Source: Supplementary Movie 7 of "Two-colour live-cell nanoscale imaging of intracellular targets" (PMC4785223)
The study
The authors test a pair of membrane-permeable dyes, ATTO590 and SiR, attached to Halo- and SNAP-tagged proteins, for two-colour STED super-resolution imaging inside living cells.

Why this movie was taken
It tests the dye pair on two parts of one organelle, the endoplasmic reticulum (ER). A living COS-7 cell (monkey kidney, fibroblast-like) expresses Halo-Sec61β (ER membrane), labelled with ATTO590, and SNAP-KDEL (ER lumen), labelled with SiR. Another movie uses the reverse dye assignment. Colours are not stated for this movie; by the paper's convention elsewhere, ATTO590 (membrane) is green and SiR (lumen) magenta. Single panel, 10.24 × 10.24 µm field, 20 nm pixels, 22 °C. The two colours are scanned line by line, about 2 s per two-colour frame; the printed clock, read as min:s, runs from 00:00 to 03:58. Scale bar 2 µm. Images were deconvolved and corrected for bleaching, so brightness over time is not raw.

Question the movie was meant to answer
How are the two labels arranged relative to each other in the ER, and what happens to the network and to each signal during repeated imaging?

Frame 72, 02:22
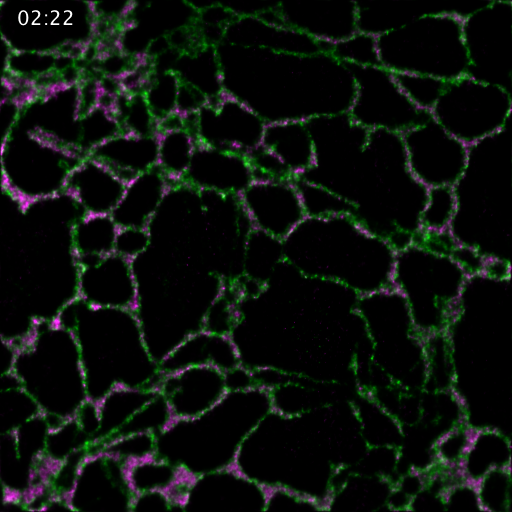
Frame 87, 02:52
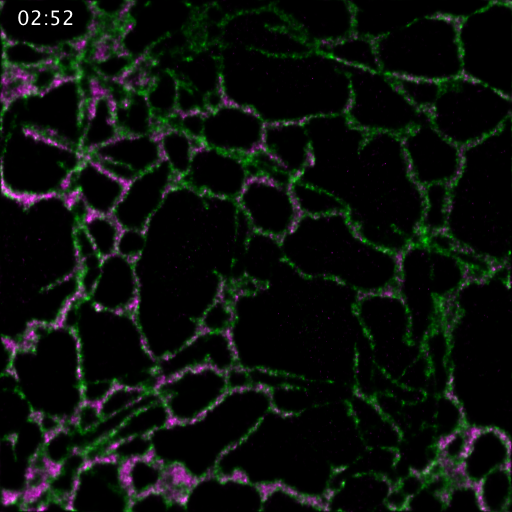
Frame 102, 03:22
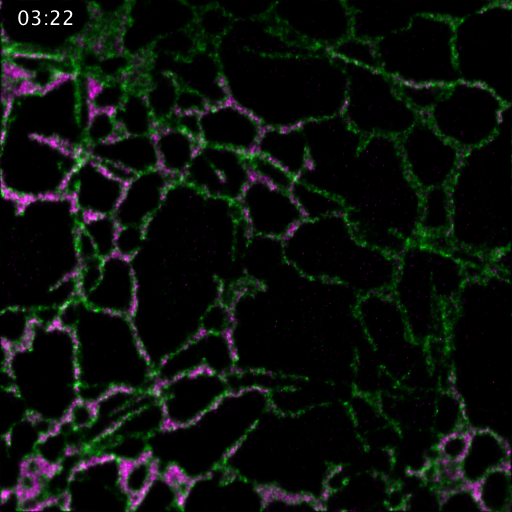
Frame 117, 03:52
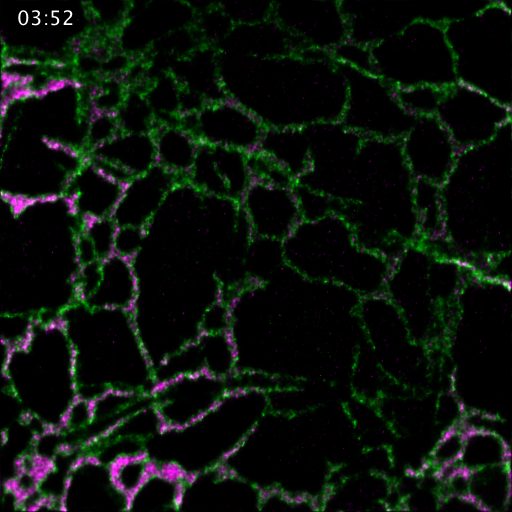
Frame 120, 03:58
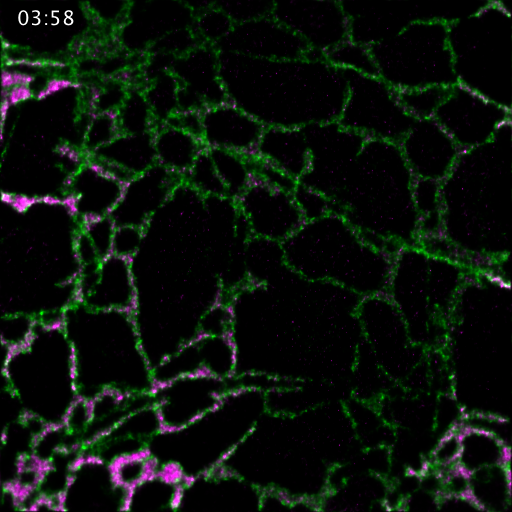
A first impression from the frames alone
A late tubule at the field edge is rich in both labels, brightest toward the unscanned area. Seen: from about 03:42 a straight tubule in a KDEL-depleted region becomes strong in Sec61β, and at 03:50-03:58 its edge end also carries clear KDEL that fades inward. Inference: it may be fresh membrane and lumen pulled or flowing in from outside the scanned area, a natural tracer for resupply. If so, Sec61β bleaches too and is partly masked by correction, and the inward length of the KDEL signal measures luminal entry. Coming into focus or two overlapping tubules could also raise both signals, though focus alone does not readily give the KDEL gradient.

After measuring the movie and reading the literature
Brightly labelled ER tubule enters a photobleached field
Late in the movie one ER tubule grows in from the edge of the imaged square, brighter than the faded network in both its membrane label and, near the edge, its interior label, probably because it comes from ER the laser had not been bleaching.

The cause cannot be tested directly: there are no raw channels, no view outside the scanned square, and no depth information. What follows separates what is seen from what is inferred.

Seen: one tubule, at one place. At frame 106 the right edge at mid-height is nearly empty of luminal label. One frame later (03:32, earlier than reported) a tubule end appears there, strong in both Sec61β and KDEL. Its excess signal advances roughly 1.6 µm inward by frame 116, though part of the path crosses older ER, so this is not a clean tip track. The field does not shift. Whole-frame sharpness is flat, but that test could miss a local change. By then the right-half network had faded from a median of 43 to 9 in KDEL and 66 to 43 in Sec61β, while the tubule edge read 178 and 144 (maximum over 7 px).

Inferred: it comes from ER that had escaped repeated bleaching. The paper corrected bleaching with an exponential fit, which would brighten whole frames rather than one tubule. Background noise suggests a late KDEL gain of about 2.6, which would put the tubule near the network's starting level; the same proxy is unreliable for Sec61β.

Movie 1 repeats the membrane part: two Sec61β tubules enter from the right edge at frame 25, with ridge medians of 107-127 against 43-47 in the faded centre. Movie 6 has a late tubule rich in both labels whose origin I did not trace. So clear edge entries occur in 2 of 3 movies viewed, but the two-label version has been seen once.

Against: KDEL also doubled in ER near the junction at frame 107, before the front arrived, with Sec61β flat. A small depth change or a second supply route could do that. A thin left-edge tubule keeps Sec61β and loses KDEL. In Movie 1, ER along the right edge is generally bright, so a regional difference is not excluded.

The claim that the KDEL fade measures luminal entry is not supported. The fade is steep but not monotonic, and KDEL brightness follows luminal thickness (PMC6314542). Sec61β exceeds the network's starting median, so extra width or overlap probably adds to it. A drop in inner KDEL after contact is intriguing, but it is one event and nearby ER gains nothing.

Neither Figure 4 nor the passages read describe this. It is a plausible instance of a known principle, fresh material arriving in a bleached region, and a caution that late brightness differences may report exposure history.

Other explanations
1. Local change of depth: about 10%. For: z is unrecorded, and KDEL doubled in nearby ER at frame 107. Against: Sec61 in the same regions was flat (39.8 to 42.0, 39.5 to 39.6, 40.5 to 39.0), and Movie 1 tubules extend across empty background.
2. Overlap of two tubules or a sheet: contributes to Sec61 brightness (about 50%), not sufficient alone (about 5%). Against: local KDEL of about 4-16 beforehand cannot sum to 178.
3. ER outside the field was always richer, whatever the bleaching: about 10%. For: the left and bottom of the field are persistently KDEL-rich; in Movie 1 ER along the right edge is also bright and rises (right dense region 76 to 106). Not separable without an overview.
4. Field shift or display scaling as sole cause: under 2%.
5. Active KDEL enrichment: under 5%, not needed.
Counter-case for any general rule: a late thin tubule at the left edge keeps Sec61 (51 to 41, frames 91-119) but loses KDEL (27 to 2.6), and its origin is unclear.

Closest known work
Nearest opened: PMC6314542 (Schroeder 2019, passages): live STED of KDEL and Sec61β in COS-7 cells; KDEL brightness follows luminal thickness, which supports the caliber rival. The passages read do not describe a tubule entering a bleached field.
PMC11643642 (passages): model of ER luminal transport; reviews FRAP and photoactivation and cites D of about 0.6 µm²/s. No such event in the passages read.
PMC4785223 (source, opened): same data, event not described in what was read.
PMC3557157 (quantitative FLIP) and PMC9440750 (ER FLIP in neural progenitors): abstracts only, not opened; same principle of repeated bleaching with exchange from outside.
Left as new: only this instance, with membrane and lumen seen together in one incoming tubule.

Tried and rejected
Field shift, crosstalk, and bleach correction as sole cause. A general brightening toward field edges was sought; profiles were mixed and followed regional ER density, so they give no support. A tubule appearing at frame 105 from the lower-right KDEL-rich patch has ordinary local levels (KDEL 30-42, Sec61 43-48). The top-right corner gains KDEL late (11 to 27, with Sec61 44 to 56), compatible with edge supply but not traced. Edge entries were picked by eye, not by a systematic search. Could not be run: raw channels, overview outside the field, z.

